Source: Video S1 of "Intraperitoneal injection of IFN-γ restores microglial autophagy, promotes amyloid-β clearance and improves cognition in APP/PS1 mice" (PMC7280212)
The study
The authors inject the cytokine IFN-γ into the abdomen of APP/PS1 mice, a model of Alzheimer's disease, and test what it does to autophagy, amyloid-β (Aβ), microglia and memory. They also image microglia and Aβ in the living brain.

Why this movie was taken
It is the live-imaging part of the work on microglia and Aβ. It shows the somatosensory cortex of an anaesthetised CX3CR1-GFP+/- mouse, about six months old, by two-photon microscopy through thinned skull, typically to 150 µm below the brain surface. CX3CR1-positive cells (mainly microglia) are green. Rhodamine-labelled Aβ1-42 (red to orange), injected into the left lateral ventricle one day earlier, is the second label. White arrowheads, fixed in place, mark rhodamine-Aβ. There is a single panel; the printed clock runs from 0 s to about 29 min. The scale bar length is not stated. The paper does not say whether this mouse received IFN-γ.

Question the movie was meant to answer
How do the green cells behave over time in relation to the labelled Aβ, and does either change in shape, position or brightness?

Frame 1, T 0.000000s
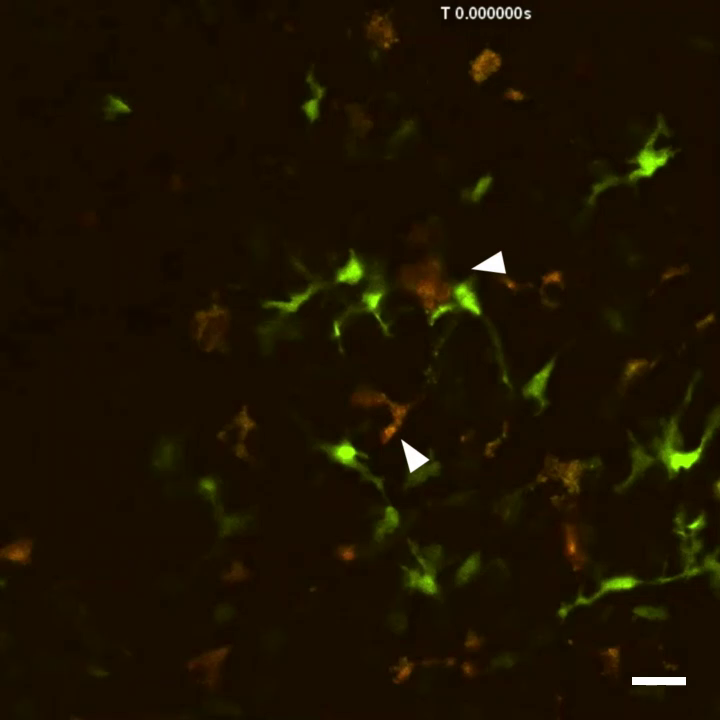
The system is the immune surveillance of the cortex. Microglia, the resident macrophages, express GFP from the CX3CR1 locus. In healthy cortex, other imaging work shows their cell bodies staying put while fine processes extend and retract over minutes, sampling the tissue. Receptors on those processes can bind Aβ, and the cell can then engulf it and send it to lysosomes. Here the Aβ is injected rhodamine-Aβ1-42 that has had a day to spread from the ventricle, so its deposits need not be plaques. The movie tests whether microglia move toward, touch or remove it within half an hour.

At time zero, the microglia are scattered, with compact bodies and a few visible branches; finer ones may be too dim or out of the optical section. Encounter has already begun at the upper arrowhead, where one microglion lies against a diffuse Aβ deposit, a short, thick process curving along its edge while thinner processes reach away. The branched deposit at the lower arrowhead has no clear microglial contact, though a cell lies just beyond it. Elsewhere, some granular, branched rhodamine patches have a cell-like outline, perhaps Aβ already taken up by cells, though autofluorescence could contribute. Contact alone does not establish engulfment.

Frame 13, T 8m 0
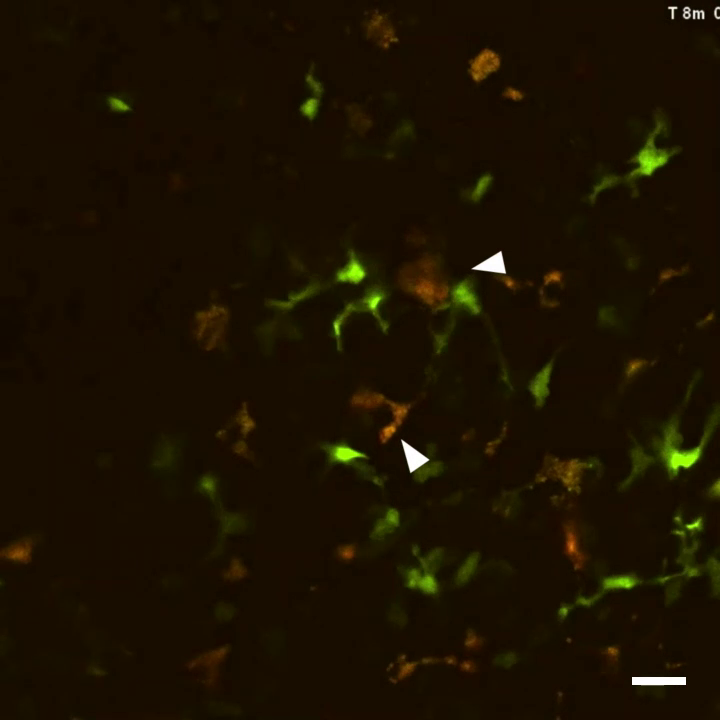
The branched microglia are surveying by remodelling their arms while their cell bodies stay in place. The cell at the upper arrowhead shows this best. Over the first four minutes, the thick process curving along the Aβ deposit thins and largely withdraws. Meanwhile, its branch running toward the lower deposit gains a swelling, which by about 5–7 minutes joins a small loop of fine strands below the deposit. Actin-driven retraction and regrowth probably underlie this switch. The body also dims, so a slight focus shift may exaggerate the loss. The microglion beside the lower deposit becomes tapered, with a short point extending just below the Aβ, while its longer trailing process fades.

One cell does travel. Near the scale bar, far from the arrowed Aβ, a dim, smooth, branchless GFP-positive cell moves about half a scale-bar length in six minutes, turning as it goes, then stops beside a microglial process. Such whole-body movement suggests amoeboid crawling by another CX3CR1-positive cell type, perhaps a macrophage or monocyte; its identity is a guess.

Both arrowed deposits keep their position and general outline, with no sign of engulfment or clearance within eight minutes.

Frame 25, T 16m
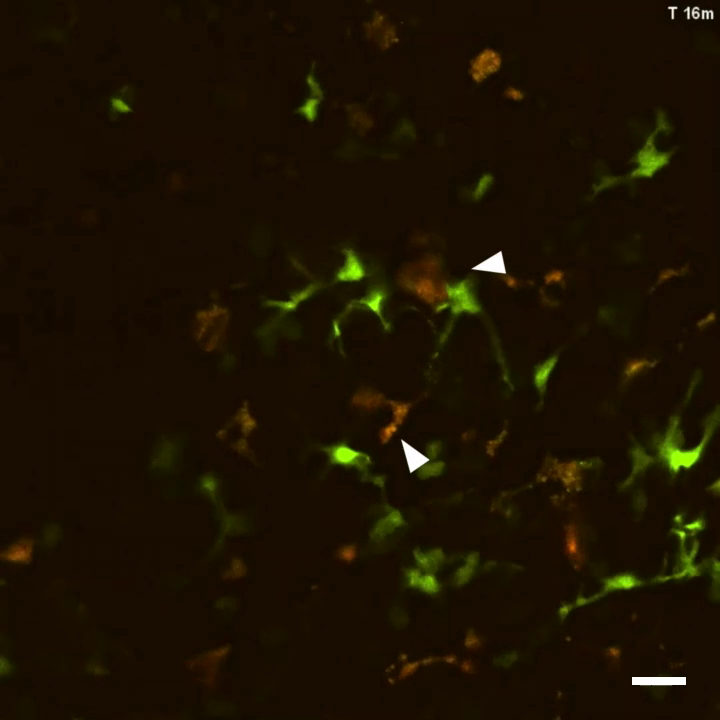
The microglia keep remodelling, but their arms go back and forth rather than building toward the Aβ. In the cell at the upper arrowhead, the swelling on the branch running toward the lower deposit flattens within the first few minutes, leaving a thin, beaded strand. The body brightens and becomes more angular, with a short projection against the lower edge of the Aβ. Cytoplasm may be returning from the branch, though focus could contribute; the earlier "favoured branch" now looks like a transient bulge, not a committed advance.

The microglion beside the lower deposit also reverses: its point pulls back, its body rounds up, and its trailing process becomes visible again. A spindle-shaped neighbour slims as its bulk shifts toward one end, leaving a thin tail at the other, perhaps a sign of cytoplasm flowing along the cell.

Both arrowed deposits stay in place without clear loss, so sustained contact at the upper one has not produced visible engulfment or clearance by 16 minutes.

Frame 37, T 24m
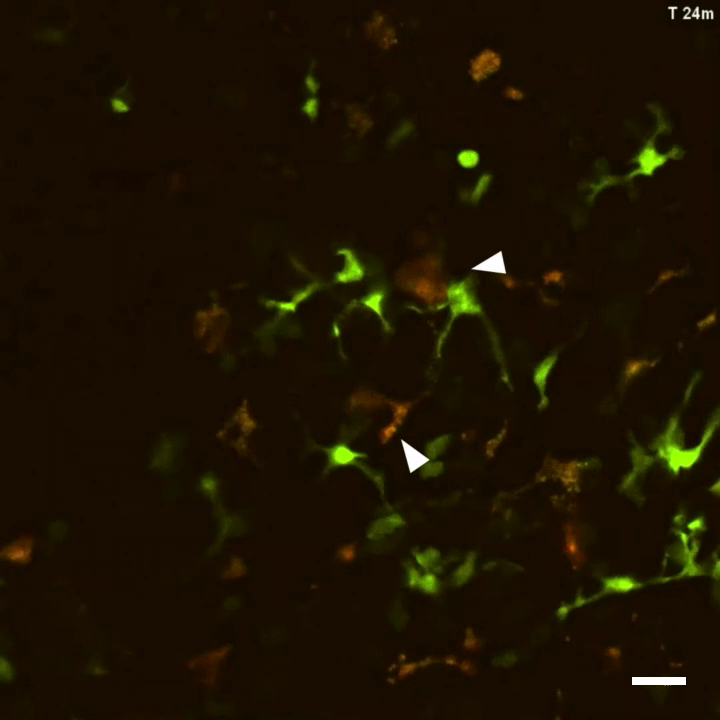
The microglia continue to survey from anchored bodies, and the cell at the upper arrowhead refills its arms. After a brief dimming near 20 minutes that probably reflects focus, the branch running toward the lower deposit thickens near the body. The short projection under the Aβ stays, and a faint arched strand beyond it brightens from about 21 minutes until the two nearly meet below the deposit; the strand could belong to this cell or to its neighbour. The microglion beside the lower deposit becomes star-shaped, with fine arms around a rounded body, but none grips the Aβ.

A dim, smooth cell on the other side of the lower deposit, partly hidden by the arrowhead, fills out on the side away from the Aβ at 22–24 minutes, perhaps the start of a crawl.

Between 23 and 24 minutes, a compact, round GFP-positive cell appears above the upper deposit, beside a rod-shaped cell. Such a sudden, branchless arrival suggests a blood monocyte, which also expresses CX3CR1, pausing in a capillary; without a vessel label, this is a guess.

Both arrowed deposits stay in place without clear loss or engulfment.

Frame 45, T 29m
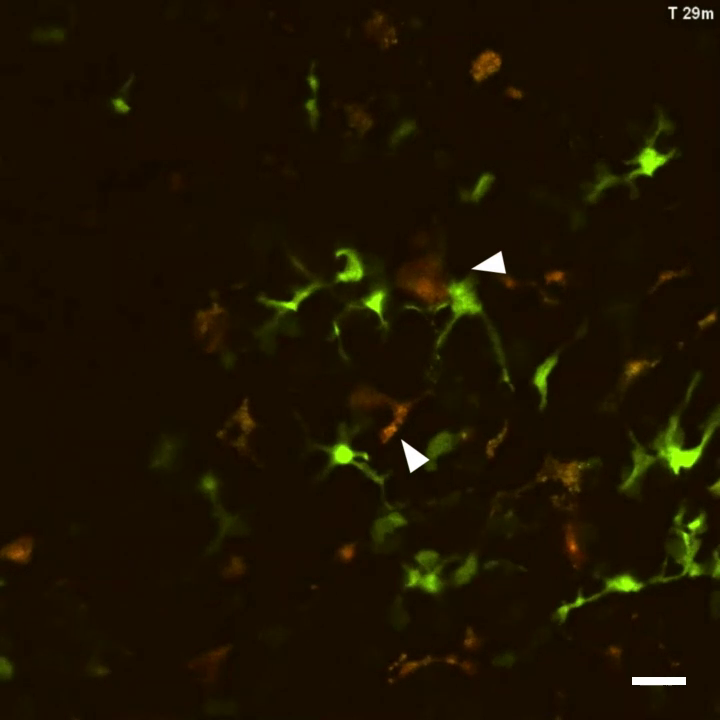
The branched microglia hold their positions and make only small local changes. The cell at the upper arrowhead keeps its short projection under the Aβ, the arched strand beyond it and both long branches, but no cup forms around the deposit. The star-shaped microglion near the lower deposit develops a bulb-tipped side arm by 27–29 minutes, which does not touch the Aβ; it is probably a sampling tip. The spindle-shaped neighbour shows a longer, clearer tail, perhaps a process extending or entering focus.

The dim, smooth cell beside the lower deposit now shifts bodily: its near side shrinks while its far side swells, moving its centre away from the Aβ by about a fifth of a scale-bar length. This fits amoeboid crawling.

The round cell edges slightly toward the rod-shaped cell until 27 minutes, then is gone within a frame, as a faint GFP patch shows briefly at the rod's far end. This fits a blood leukocyte slipping along a capillary, though it could have left the focal plane.

Both arrowed deposits keep their shape and approximate brightness. Over 29 minutes, the movie supports surveillance and contact, but not visible uptake or clearance; slower or earlier uptake remains possible.

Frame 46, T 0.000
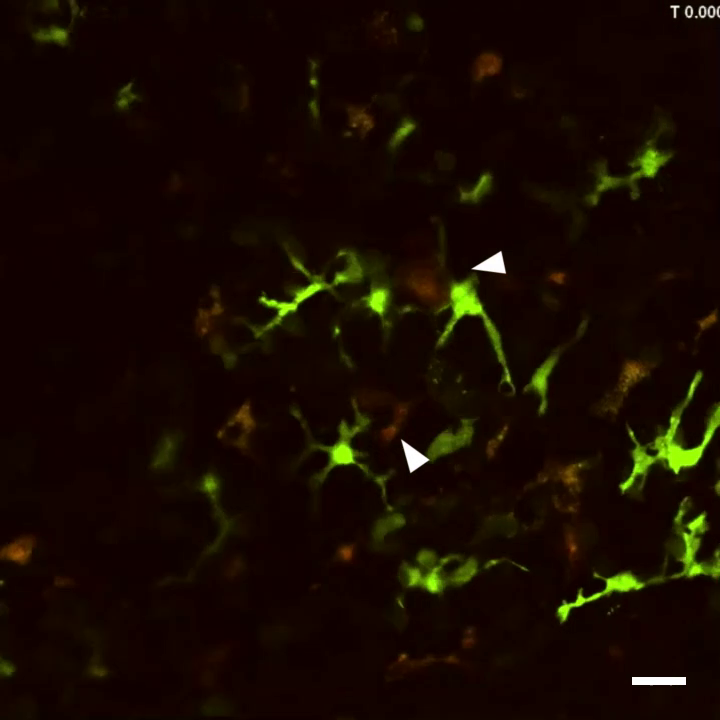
The printed clock has returned to zero, so this is either a second recording or a replay of the start. The differences from 29 minutes therefore cannot be read as sudden growth or given a rate.

The same microglia still occupy the same sites, which supports anchored bodies with changeable arms. The star-shaped microglion shows more and longer arms, one of them forked and ending near the lower Aβ deposit but clearly short of it. The microglion at the upper arrowhead has a faint new arm beside the deposit, and one long branch ends in a small, nearly closed ring. Such a ring could be a phagocytic cup or a sampling tip, but it encloses no visible rhodamine, so it is not evidence of Aβ uptake. The spindle-shaped neighbour has a short side projection pointing toward the ring, and the dim, smooth cell lies as one long body beside the lower deposit.

GFP is brighter in most cells but weaker in one close neighbour. Both arrowed deposits look roughly a third to a half fainter, as do some distant rhodamine patches, while others hold or brighten. Such mixed changes fit a shifted focal plane, with altered display settings, better than growth or clearance.

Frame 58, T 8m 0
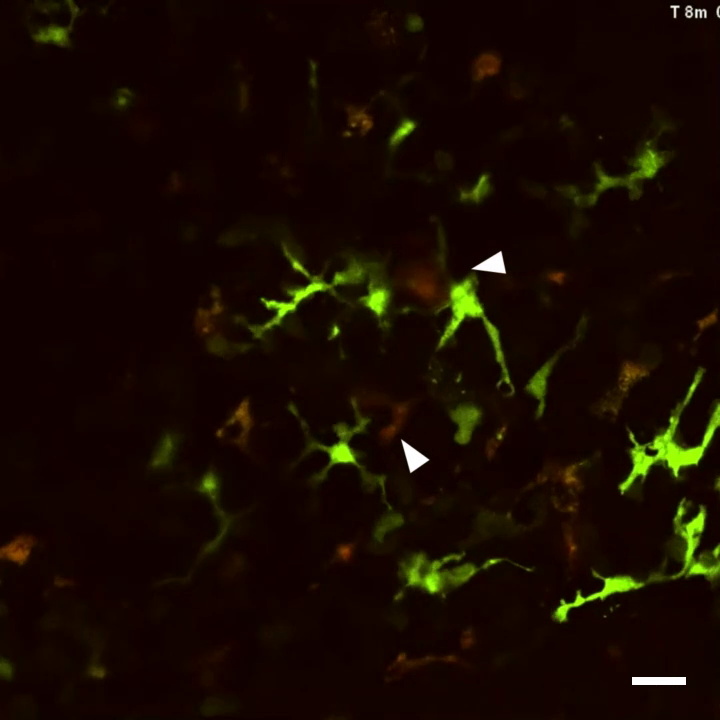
A dim, smooth, branchless GFP-positive cell next to the lower Aβ deposit is crawling while the branched microglia stay anchored. Its rear, which starts beside the deposit, draws in steadily and its front pushes the opposite way, so the elongated body becomes compact and ends farther from the Aβ. Such whole-body movement suggests actomyosin-driven amoeboid migration. The cell could be a perivascular macrophage or an infiltrating monocyte rather than a surveying microglion, but without a vessel or lineage marker this is a guess.

The microglion at the upper arrowhead keeps its long branches, and the ring at one tip persists without visible rhodamine inside. A phagocytic cup that closed on Aβ is therefore unsupported. At the lower edge of the field, a lobed microglion fills the gaps between its lobes and slightly lengthens a fine process.

Both arrowed deposits hold their place and shape. The first run's arm withdrawal does not recur, so this looks like a second recording, not a replay.

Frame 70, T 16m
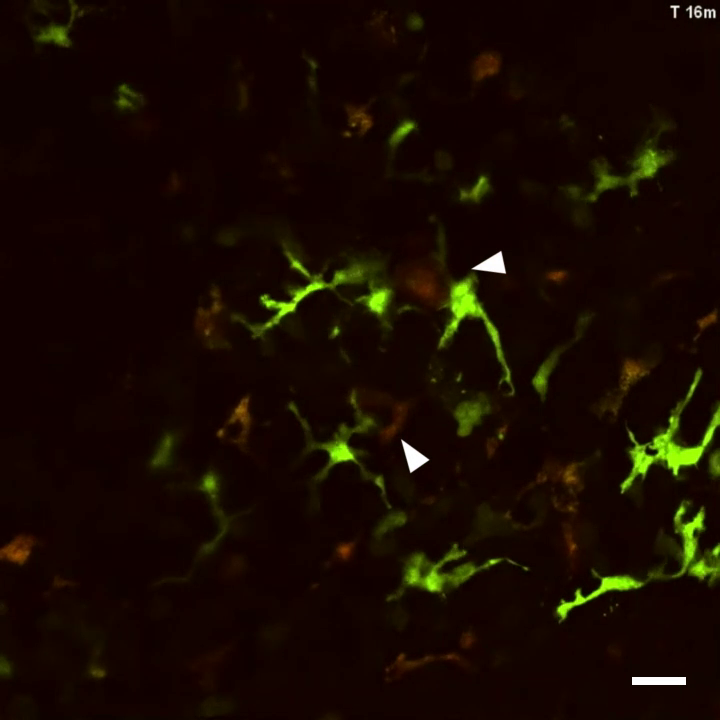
The dim, smooth cell beside the lower Aβ deposit has slowed, drawing in its narrow lower end and broadening on the side away from the deposit. Its direction still fits amoeboid movement, but the body advances little, so the crawl is intermittent.

The spindle-shaped cell now changes most. Its side projection toward the ring flattens and its lower tail shortens, gradually at first and more clearly by 16 minutes, leaving a slim body with its bulk shifted toward the long upper process. Actomyosin contraction at that end could move cytoplasm this way, though the cell also dims, so tilt out of focus may contribute. The projection gave no lasting contact with the ring-tipped branch.

The ring itself persists, still without visible rhodamine, which argues against a rapidly closing phagocytic cup. The lobed microglion regains gaps between its lobes and its fine process no longer lengthens, another reversal. The star-shaped microglion keeps its arm near the lower deposit without visibly enclosing it. Both arrowed deposits remain in place, with no sign of uptake or clearance.

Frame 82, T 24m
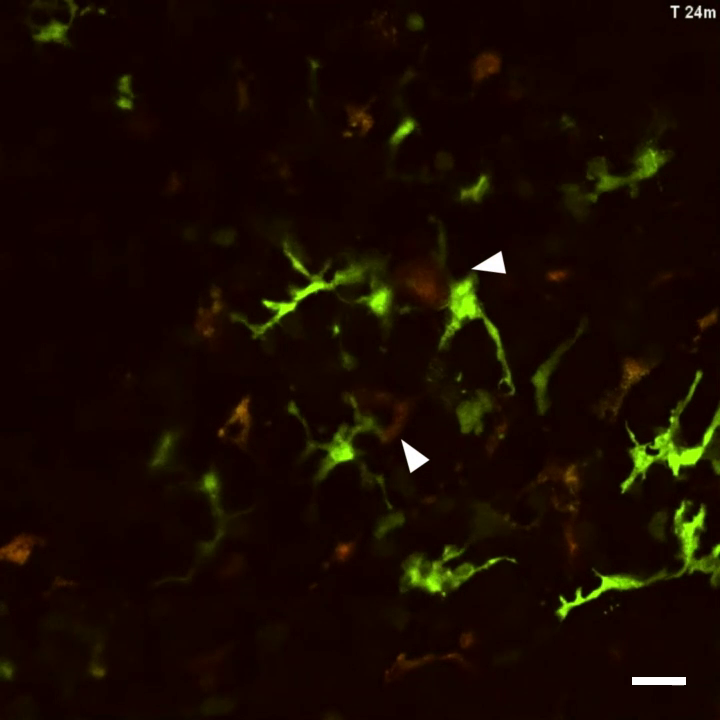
The star-shaped microglion now reaches the lower Aβ deposit. Between about 18 and 20 minutes, one fork of its nearest arm pushes out a thin extension that crosses the remaining gap, roughly a third of a scale-bar length, and meets the deposit's lower tip. Actin assembly at the tip probably drives this, and receptors there could sense Aβ, though neither is labelled. The contact is still present at 24 minutes, so it outlasts a passing brush, but the tip neither broadens into a cup nor wraps the Aβ.

Other microglia withdraw or reshape arms at the same time. The lobed microglion's long fine process shortens, a thin process on its opposite side draws in, and a small loop without visible rhodamine becomes clearer along the remaining arm. The spindle-shaped cell extends its lower tail again, so the previous shortening was reversible, although dimming leaves room for a focus change. The dim, smooth cell barely travels, so its crawl has nearly stalled.

The ring-tipped branch persists. Neither arrowed deposit visibly moves or shrinks, so a few minutes of direct contact bring no detectable clearance.

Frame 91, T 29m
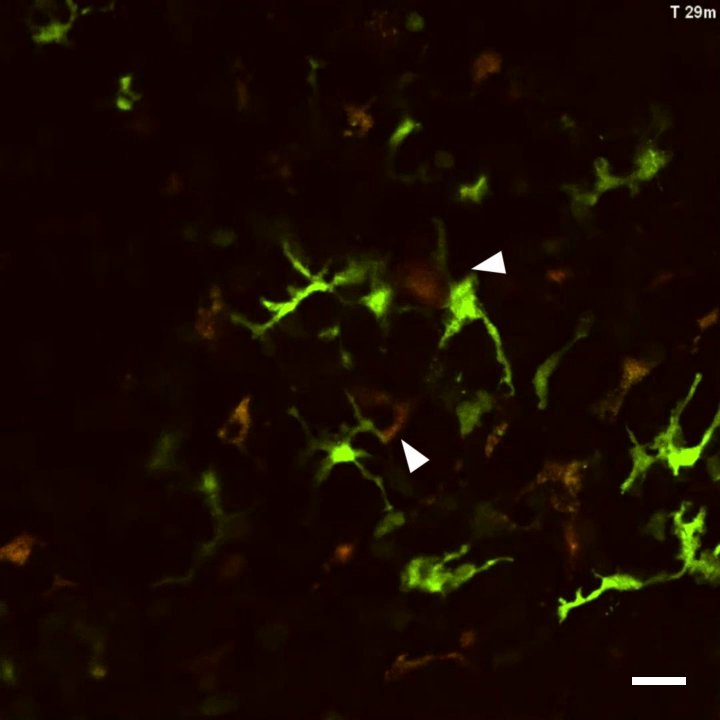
The microglia keep remodelling around anchored bodies, and the star-shaped cell maintains its contact with the lower Aβ deposit. The contacting arm narrows and sharpens around a clear gap beside the body, and its tip still meets the deposit's lower end about ten minutes after arriving. This supports sustained sampling or adhesion, but the tip does not wrap the Aβ, and no rhodamine visibly passes along the arm. At 29 minutes, tip and deposit brighten together in one step while several distant structures change too, so a focus shift is likelier than Aβ gathering there.

The lobed microglion smooths its outline and lengthens a short side arm, while the spindle-shaped cell's lower tail shortens slightly again. The ring at the branch tip keeps its size and its small opening, still without visible rhodamine, so no cup closes. A round GFP-positive cell appears in a single frame near 27 minutes beside the two-lobed cell, perhaps another leukocyte passing in blood.

Both arrowed deposits remain. Across both recordings, microglia probe and touch Aβ without visible engulfment or clearance, and without a comparison animal this says nothing about IFN-γ.

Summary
Microglia patrol the cortex by keeping their bodies anchored while extending and withdrawing arms, probably by actin turnover; receptors on those arms can bind Aβ and lead to engulfment. In the first recording (0–29 min), the microglion at the upper arrowhead already lies against Aβ at 0 s. Its thick process largely withdraws by about 4 min, a branch swells by 5–7 min and flattens after 8 min, and a short projection then stays under the Aβ. Dim, smooth cells crawl meanwhile: one far from the arrowed Aβ at 0–6 min, another away from the lower deposit from about 22 min.

The clock then resets. The same cells keep their sites but most look brighter and more branched, probably because focus and display settings changed. In this second recording, the smooth cell beside the lower deposit moves farther away by 8 min and nearly stalls by 24 min. At 18–20 min, an arm of the star-shaped microglion extends to the lower deposit and stays there to the end. The arrowed Aβ stays in place throughout, without visible engulfment.

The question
The movie answers partly. The microglia change arm shape over minutes but hold their bodies still; they touch Aβ without surrounding it. The upper cell shows partly reversible contact in the first recording, and the star-shaped cell shows a new contact, lasting about ten minutes, in the second. Both deposits keep their position and general shape within each recording, and the lower one shows no clear loss of brightness after it is touched. They look fainter after the clock reset, but distant rhodamine patches change in both directions, so this is not evidence of clearance. One focal plane cannot exclude uptake above or below it, slow uptake, or uptake before imaging. Without a known treatment or comparison animal, nothing here tests IFN-γ.

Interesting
A nearly closed ring ends one arm of the upper microglion through the second recording, keeps its size and never holds visible rhodamine. It could be a stalled phagocytic cup, a sampling tip or a loop around something unlabelled. The ring is clear; its function is a guess. Fast z-stacks with actin and synapse or membrane labels would test this.

At least two dim, smooth cells move while branched microglia stay anchored, which suggests a different CX3CR1-positive population, such as perivascular macrophages or monocytes. I am fairly sure of the movement, but unsure of identity. A vessel dye with CD206, CCR2 and P2RY12 labelling could separate the options.

Round GFP-positive cells appear and vanish (about 24–27 min in the first recording, a single frame near 27 min in the second), perhaps leukocytes pausing in capillaries. I am moderately sure they are transient, but focus shifts could contribute. Plasma dye, intravascular anti-CD45 and faster volume imaging would test this.

